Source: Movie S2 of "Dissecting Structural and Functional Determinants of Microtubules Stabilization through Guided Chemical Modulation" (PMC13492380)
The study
The authors made paclitaxel derivatives that stabilise microtubules and tested how drug-bound microtubules affect motor transport and the microtubule-binding protein Tau.

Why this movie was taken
It belongs to a set following fluorescent peptide probes in living, non-differentiated human SH-SY5Y neuroblastoma cells. The Cy5 label (apparently the red) marks either Cy5-DBP, which binds dynein light chain LC8 (retrograde transport), or Cy5-KBP, which binds kinesin-1 light chain KLC1 (anterograde transport). If this is S2, the probe is Cy5-DBP and the cells received only the solvent DMSO; other movies in the set use paclitaxel, Flutax-2, 1a or 1b. The grey layer looks like transmitted light (not stated). Single panel, confocal, 63x objective, two-layer z-stacks every 1.793 s for 3 min; the printed clock runs 00:00 to 02:59 (min:s). Scale bar 10 µm.

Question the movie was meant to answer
How do the probe-labelled particles move inside the cells over about 3 min, and how far and how fast?

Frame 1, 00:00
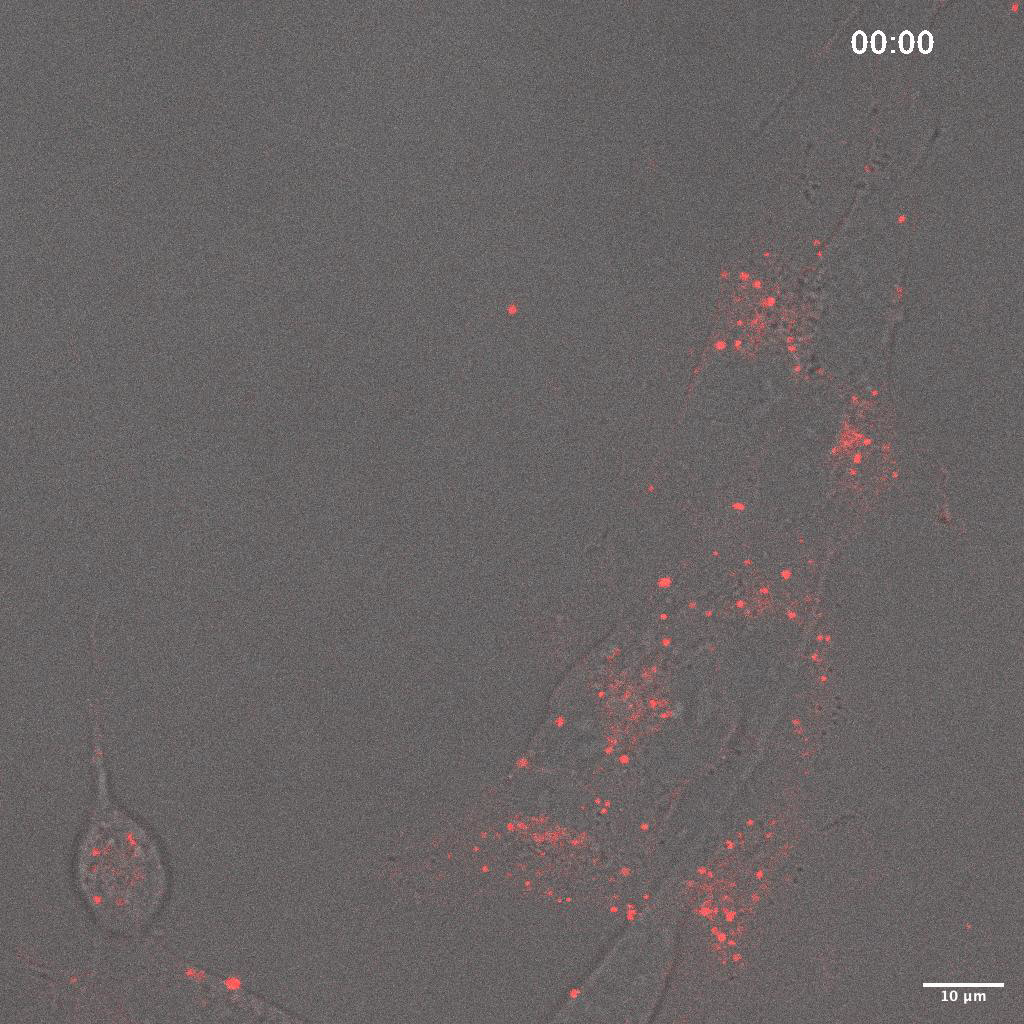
These are living, undifferentiated SH-SY5Y neuroblastoma cells, whose microtubules serve as tracks for motor-driven cargo. In many animal cells, microtubule minus ends gather near the centrosome: dynein carries lysosomes and similar cargo inward, kinesins carry them outward [PMC9452499], and many vesicles bind both and switch direction. Which probe and treatment this movie shows is not settled. Cy5-DBP would mark material associated with the dynein light chain LC8, Cy5-KBP material associated with kinesin-1 light chain. LC8 also has more than 100 binding partners [PMC9481538], so even a DBP spot is not proof of an active dynein.

At the start, the flattened, overlapping cells hold the probe in discrete particles, the brightest about 1 µm across, plus a finer haze. Both concentrate in patches beside smooth, probe-poor areas that are probably nuclei, as expected of cargo gathered near a microtubule-organising centre. The large puncta are probably endosomes or lysosomes, or clusters of them, rather than single motors. Other particles lie scattered toward cell margins, and a rounded cell with a thin process carries puncta in its body and faint signal along that process. An isolated spot in apparently cell-free space may be extracellular probe. One frame cannot tell moving from tethered particles; the next three minutes test that.

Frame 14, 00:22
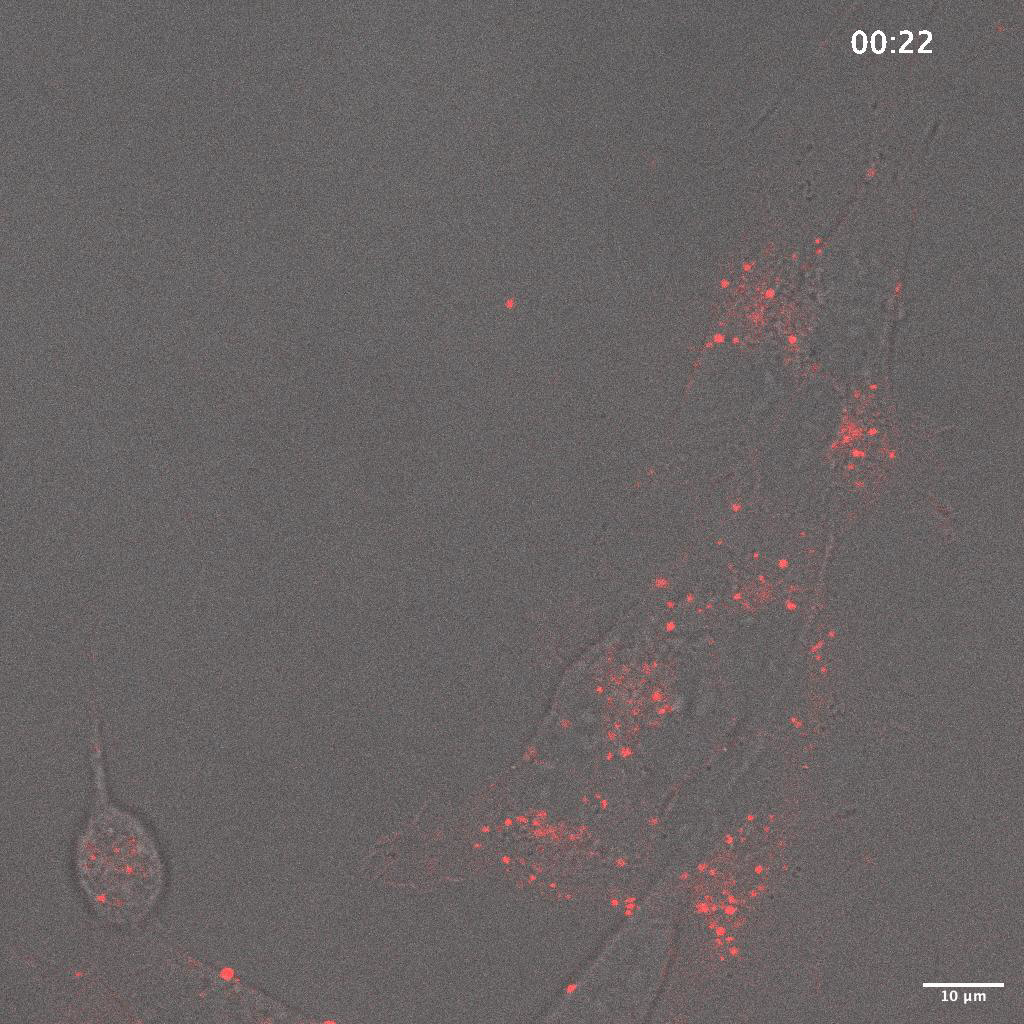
Some cargo already makes directed runs, while most stays confined over these 22 s. The clearest runner is a bright punctum on the outer edge of the upper cell's perinuclear cluster, which travels away from the cluster for about 5 µm by 00:14, roughly 0.35 µm/s, dimming as it goes. An outward run fits a kinesin if plus ends point outward here, though neither motor nor track polarity is visible. In the lower cell, a punctum near the tapered end moves about 2.5 µm toward the cell body by 00:19, then stops.

The clusters otherwise keep their overall arrangement, and most puncta shift by about 1 µm or less relative to their neighbours. The confined majority may be held by opposing motors or by tethers; in other cells, contacts with the endoplasmic reticulum restrain endolysosomes near the nucleus [PMC8316374]. A shared shift of about 0.6 µm is drift, not transport. The isolated spot follows it but also jitters by up to about 1 µm, so it is only loosely held.

Puncta in the rounded cell look rearranged, and several marginal particles dim, but a changing focal plane could explain both, so I would not call this inward transport or loss of probe.

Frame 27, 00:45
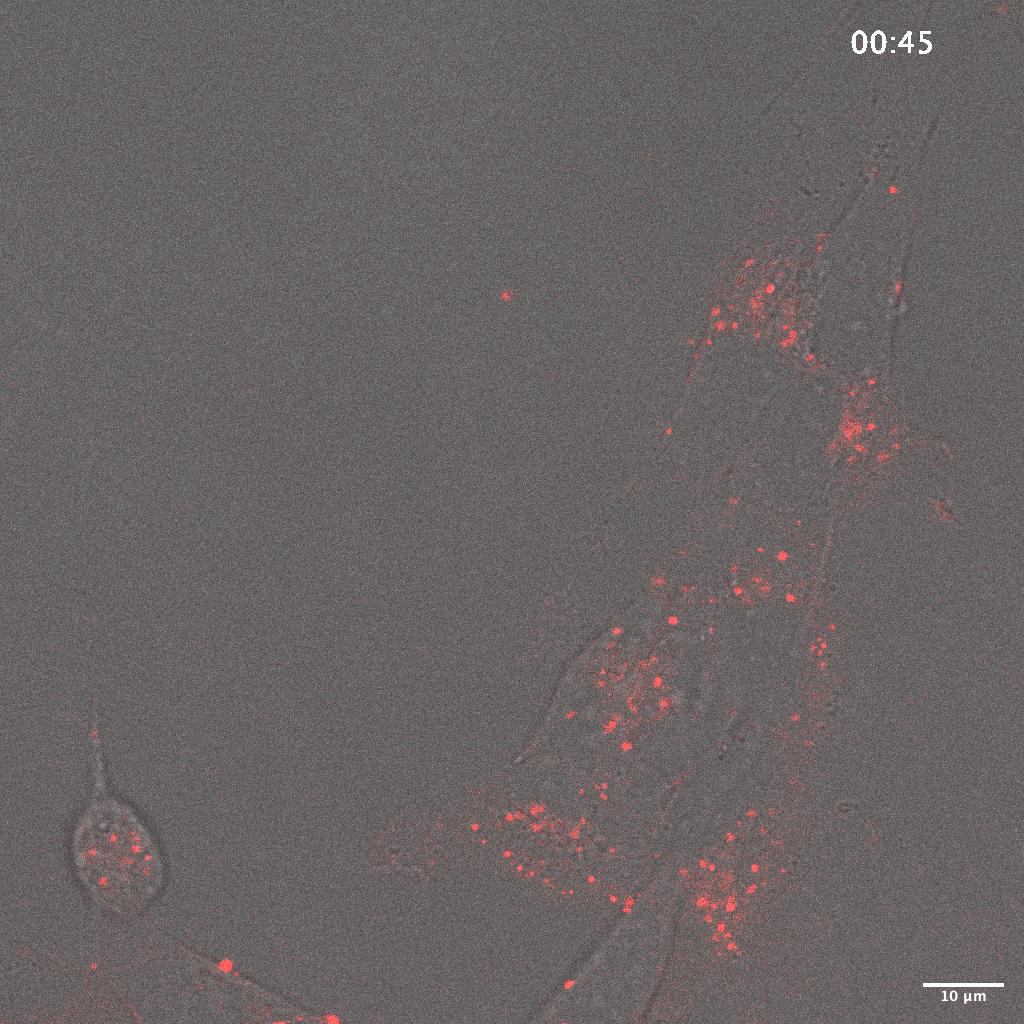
Directed runs now appear in several cells, while most labelled cargo stays confined. On the edge of the upper cell, a small punctum advances along the margin toward the perinuclear cluster. It can be followed as a dim spot from 00:22 and covers about 5 µm by 00:45, with the last 2 µm after 00:38 at roughly 0.3 µm/s. In the lower cell, a bright punctum travels about 4 µm along the lower margin between 00:26 and 00:42, near 0.25 µm/s, then stops; its path runs beside the cluster rather than toward it. Steady progress along one line suggests motor pulling on microtubules. Purified dynein carries vesicles in vitro at a median near 0.4 µm/s with frequent pauses [PMC10662051], so these speeds are plausible for motors, but they do not identify which one.

In the narrow extension beyond the upper cell, one punctum creeps inward and fades. Another, dim at 00:28, moves about 2 µm outward by 00:35, holds, then starts back by 00:45. Both are visible together, so this is not one particle jumping 4–5 µm. The reversal fits cargo carrying opposing motors. The large perinuclear puncta mostly keep their arrangement, so transport here is intermittent and selective.

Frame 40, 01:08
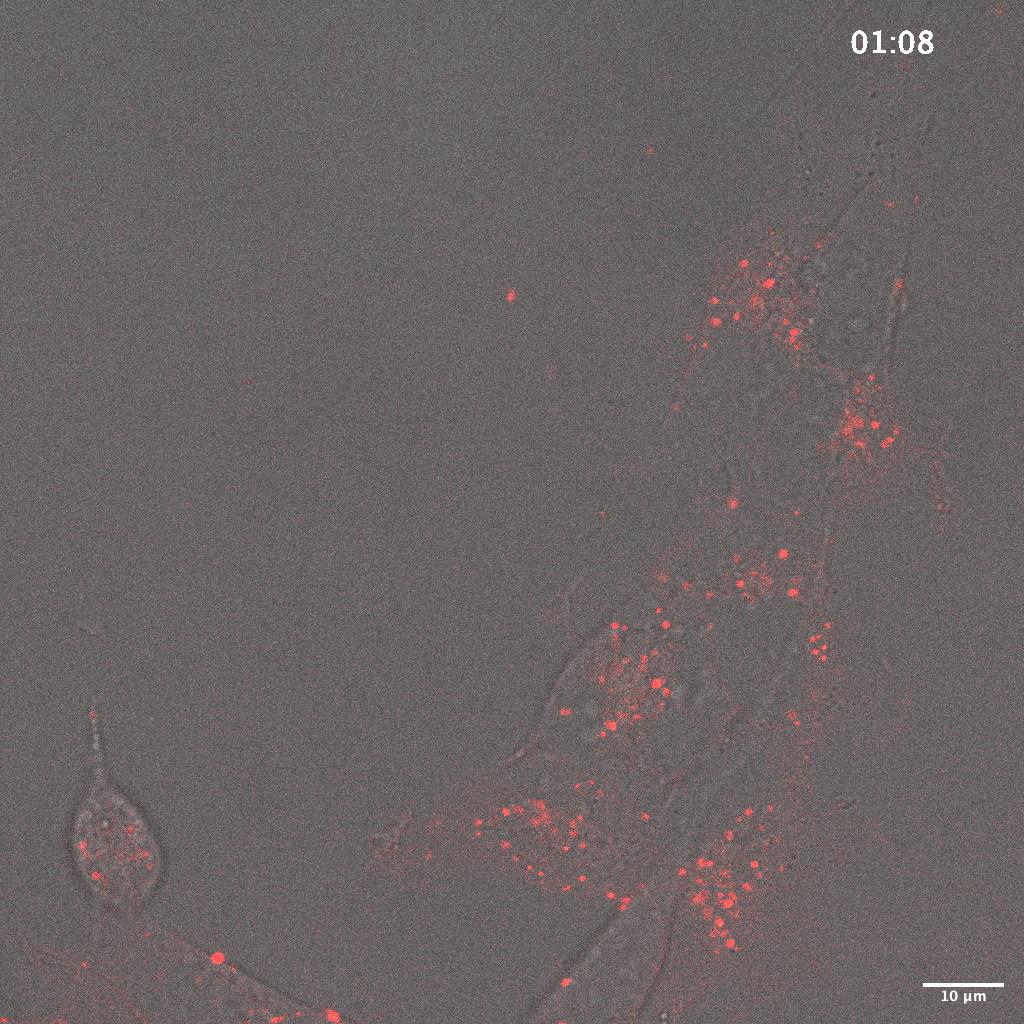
The inward run along the upper cell's margin stops short of the perinuclear cluster. That punctum covers about another 2 µm by 00:49, roughly 0.5 µm/s, then stays almost in place to 01:08 and grows fainter. Going from a run to a lasting pause fits a motor detaching, meeting an obstacle, or being balanced by an opposing motor; these frames cannot separate them.

In the narrow extension, the punctum that went outward comes back about 2 µm toward the cell by 00:54, then lingers and dims. It ends close to where its outward trip began, so the net transport is almost nil, as expected if opposing motors take turns.

In the central cell, a large punctum just outside the perinuclear cluster fades and is gone by 00:56. It could have joined the cluster or left the imaged layers; no path is visible. From 00:59, a smaller punctum comes up from below and covers about 3 µm toward the same end of the cluster by 01:08, near 0.3 µm/s, an inward run that fits dynein. Another beside the probe-poor area creeps about 1 µm. Most other large puncta hold their arrangement, so confinement still dominates and the runs seen so far are short.

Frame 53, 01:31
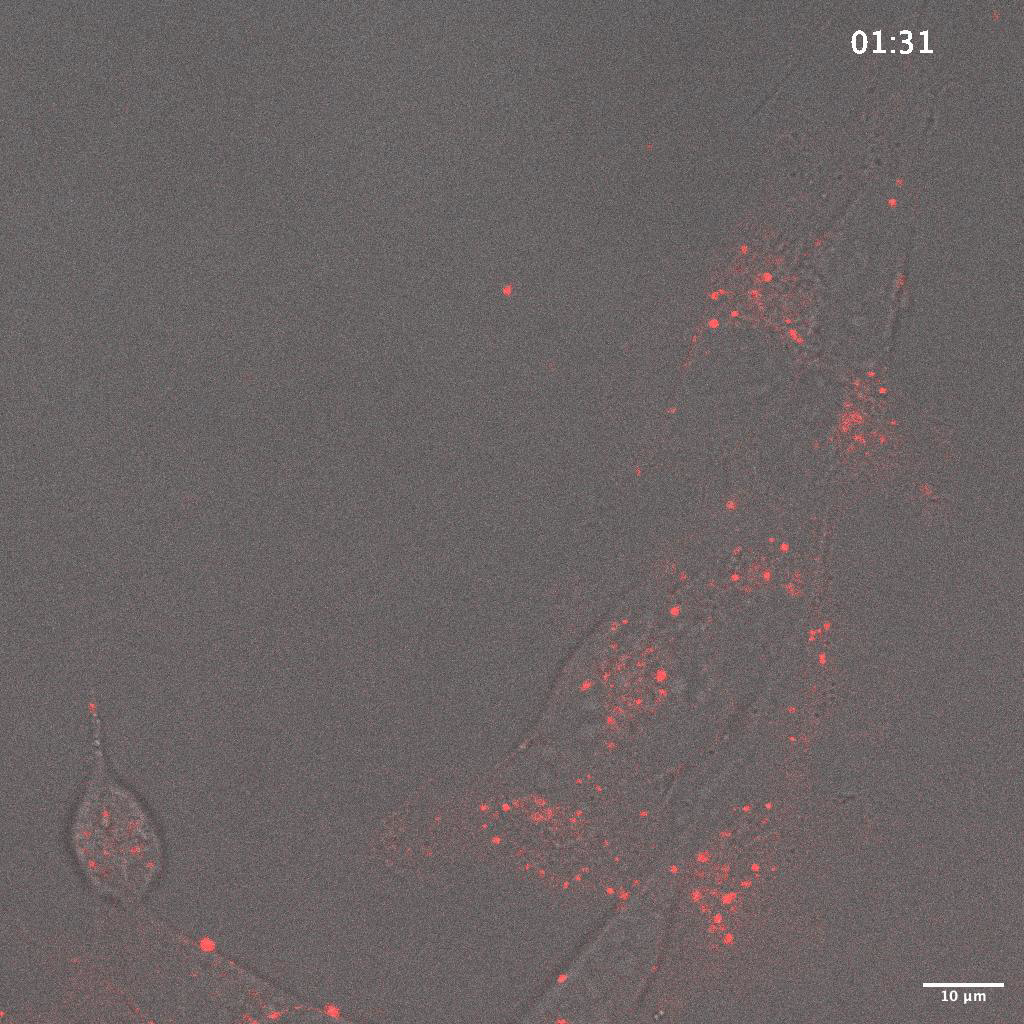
Slow, sustained travel now joins the brief runs. In the central cell, a large punctum near the outer margin holds still until about 01:12, then creeps steadily toward the perinuclear cluster. It covers roughly 4 µm beyond drift by 01:31, about 0.2 µm/s. The direction fits dynein working against drag or opposing motors. A punctum on the cluster's far side shifts about 1.5–2 µm roughly the same way, carrying it away from that cluster, so local cytoplasmic movement may contribute to both.

The upper cell's stalled punctum only wobbles by about 1 µm. Further out on that margin, a second particle can be followed from 01:18 and runs about 5.5 µm inward by 01:31, averaging 0.45 µm/s and faster at the end. Repeated use of one route suggests a shared microtubule track.

Traffic also goes the other way. In the lower cell, a small punctum leaves the cluster's lower edge and moves about 2.5 µm outward between 01:26 and 01:31. In the probe-rich wedge adjoining the upper cell, one slides about 3 µm along the cluster's outer side.

The puncta brightening in the narrow extension probably reflect focus, since the brighter one hardly moves. Most cargo elsewhere stays confined.

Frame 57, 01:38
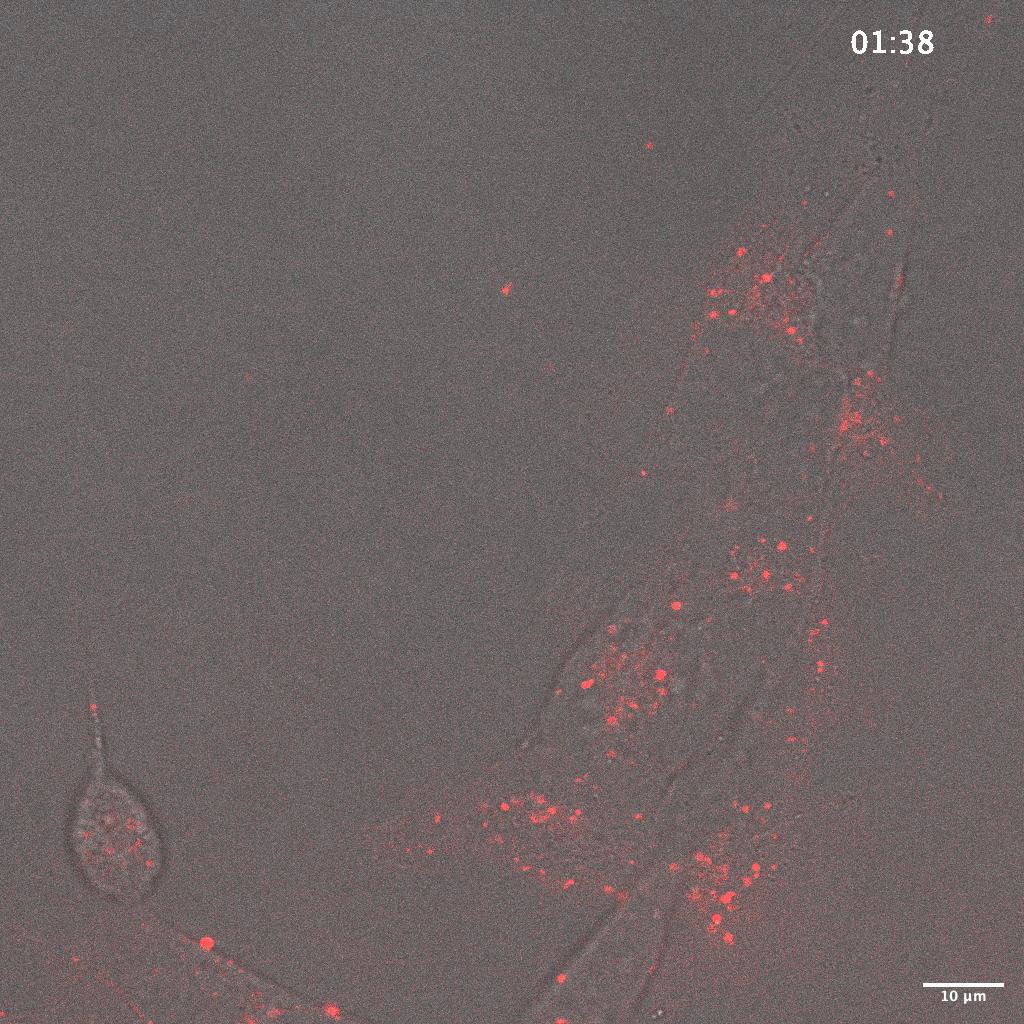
The clearest transport now is in the narrow extension beyond the upper cell. The puncta there look almost still at first, then the one nearer the cell body moves toward it, passing through intermediate positions in every frame. It covers about 3.5–4 µm by 01:38, roughly 0.5 µm/s, while a fixed spot further along the same edge does not shift. Stepwise progress along the process fits motor-driven transport on microtubules, and the direction fits dynein if plus ends point outward here. Its companion ends about 1–1.5 µm closer, so cargoes in the same process do not move as a block.

In the lower cell, the small punctum that left the cluster gains another 1.5 µm outward by 01:36, about 4 µm in all, before it is lost. Elsewhere, motion pauses. The central cell's creeping punctum has essentially stopped, and neither punctum on the upper cell's margin gains more than about 0.7 µm, so the second runner there has stalled well short of the cluster, as the first did. Several puncta dim while others brighten toward the edges of the lower cell, most likely because the focal plane shifted.

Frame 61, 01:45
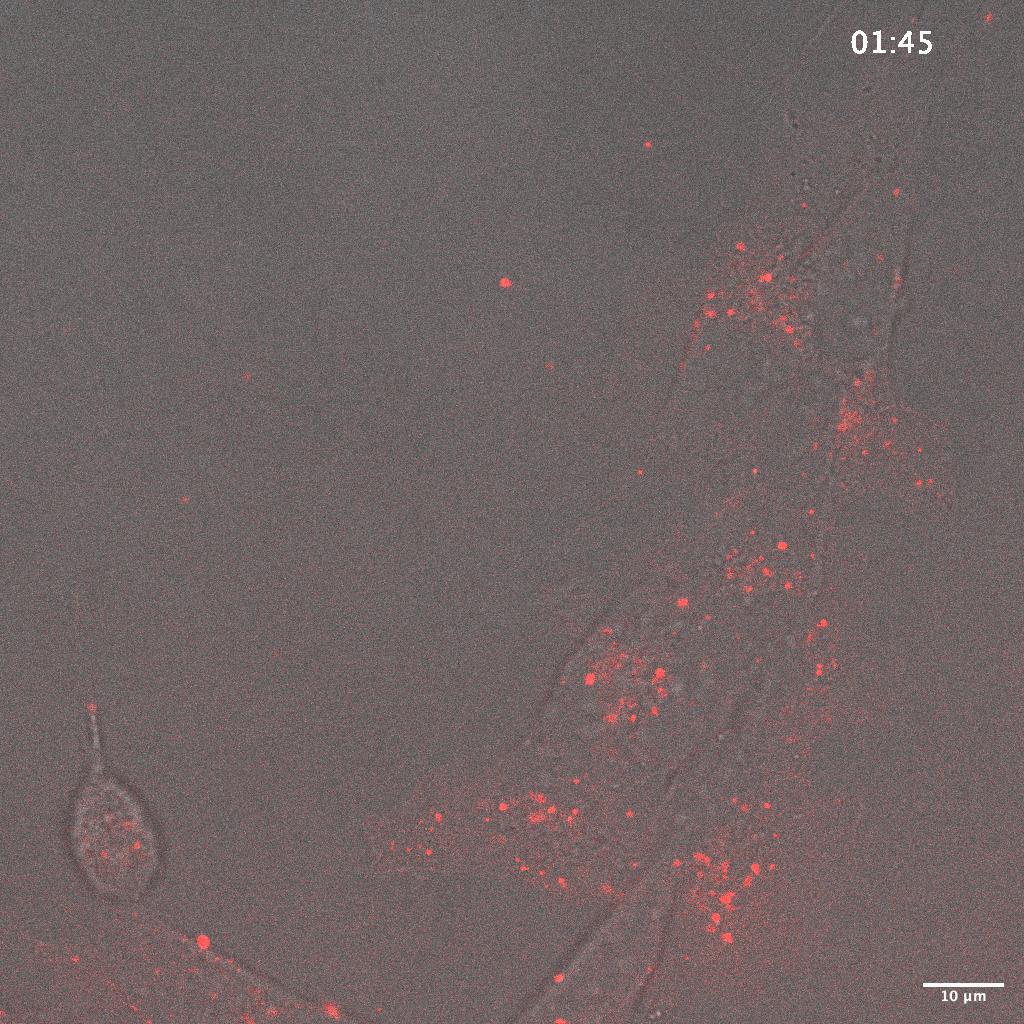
The fast run in the narrow extension carries on toward the cell body. Its punctum dims at first but is visible in every frame along one line, gaining about another 3 µm by 01:45 at roughly 0.45 µm/s, for about 7 µm since 01:31. A steady speed over that distance fits a processive motor on a long, continuous microtubule track far better than jostling or flow, and its companion further out has stopped meanwhile, so the two cargoes are driven separately.

Elsewhere, movement is slow and short. In the central cell, a large punctum just outside the perinuclear cluster creeps about 1 µm away from it, toward the neighbouring patch of puncta, while the bright punctum on the cluster's inner side holds still. In the lower cell, a small punctum creeps about 1 µm toward that cell's cluster. At roughly 0.15 µm/s, both could be motors pulling against drag or tethers, or cargo nudged by cytoplasmic flow.

The paused punctum on the upper cell's margin fades in place, so it did not visibly restart. Spots outside the cells sharpen and haze rises both in thin margins and in cell-free areas, suggesting focus moved toward the substrate, so these losses need not mean cargo left or released probe.

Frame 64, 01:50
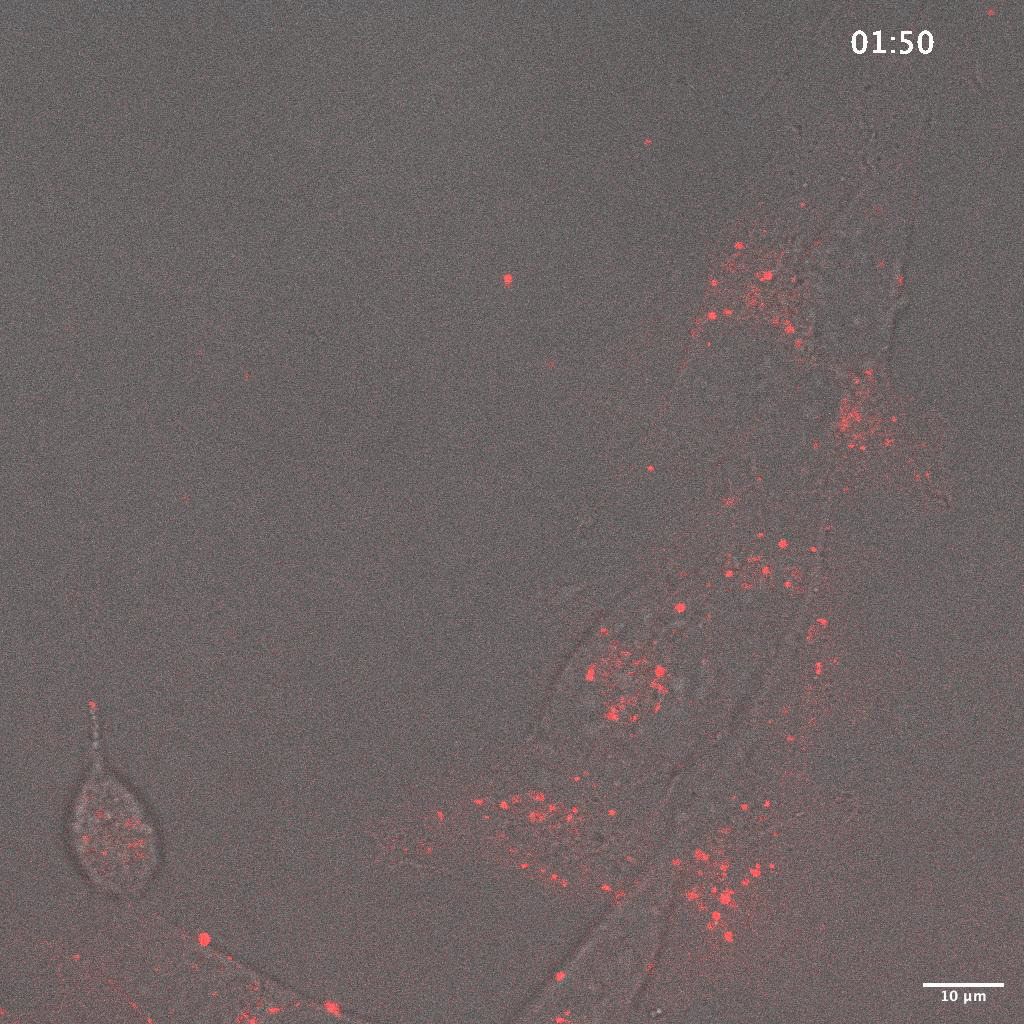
Two small cargoes make directed runs within these 5 s. In the lower cell, the punctum that crept toward the cluster at about 0.15 µm/s speeds up to roughly 0.4 µm/s, advancing in near-equal steps along one line to cover about 2 µm by 01:50. Neighbouring puncta barely move, so cytoplasmic flow now looks less likely than motor pulling on a microtubule. The speed-up could reflect release from a tether or a shift in motor balance. Its inward direction fits dynein, though the track's polarity is not visible.

In the narrow extension, the first runner halts about 1 µm further in, beside a fixed spot on the cell edge. Its companion, still until 01:47, then sets off toward the cell body and covers about 3 µm by 01:50, close to 1 µm/s, if the dimming spot is the same particle.

In the central cell, the large punctum between the cluster and the neighbouring patch reverses, moving about 1 µm back toward the cluster. Such back-and-forth motion fits cargo carrying opposing motors, but slack in a tether could also produce it. The cluster itself keeps its arrangement. Several marginal puncta fade while others sharpen, so a focus shift remains likelier than cargo loss or arrival.

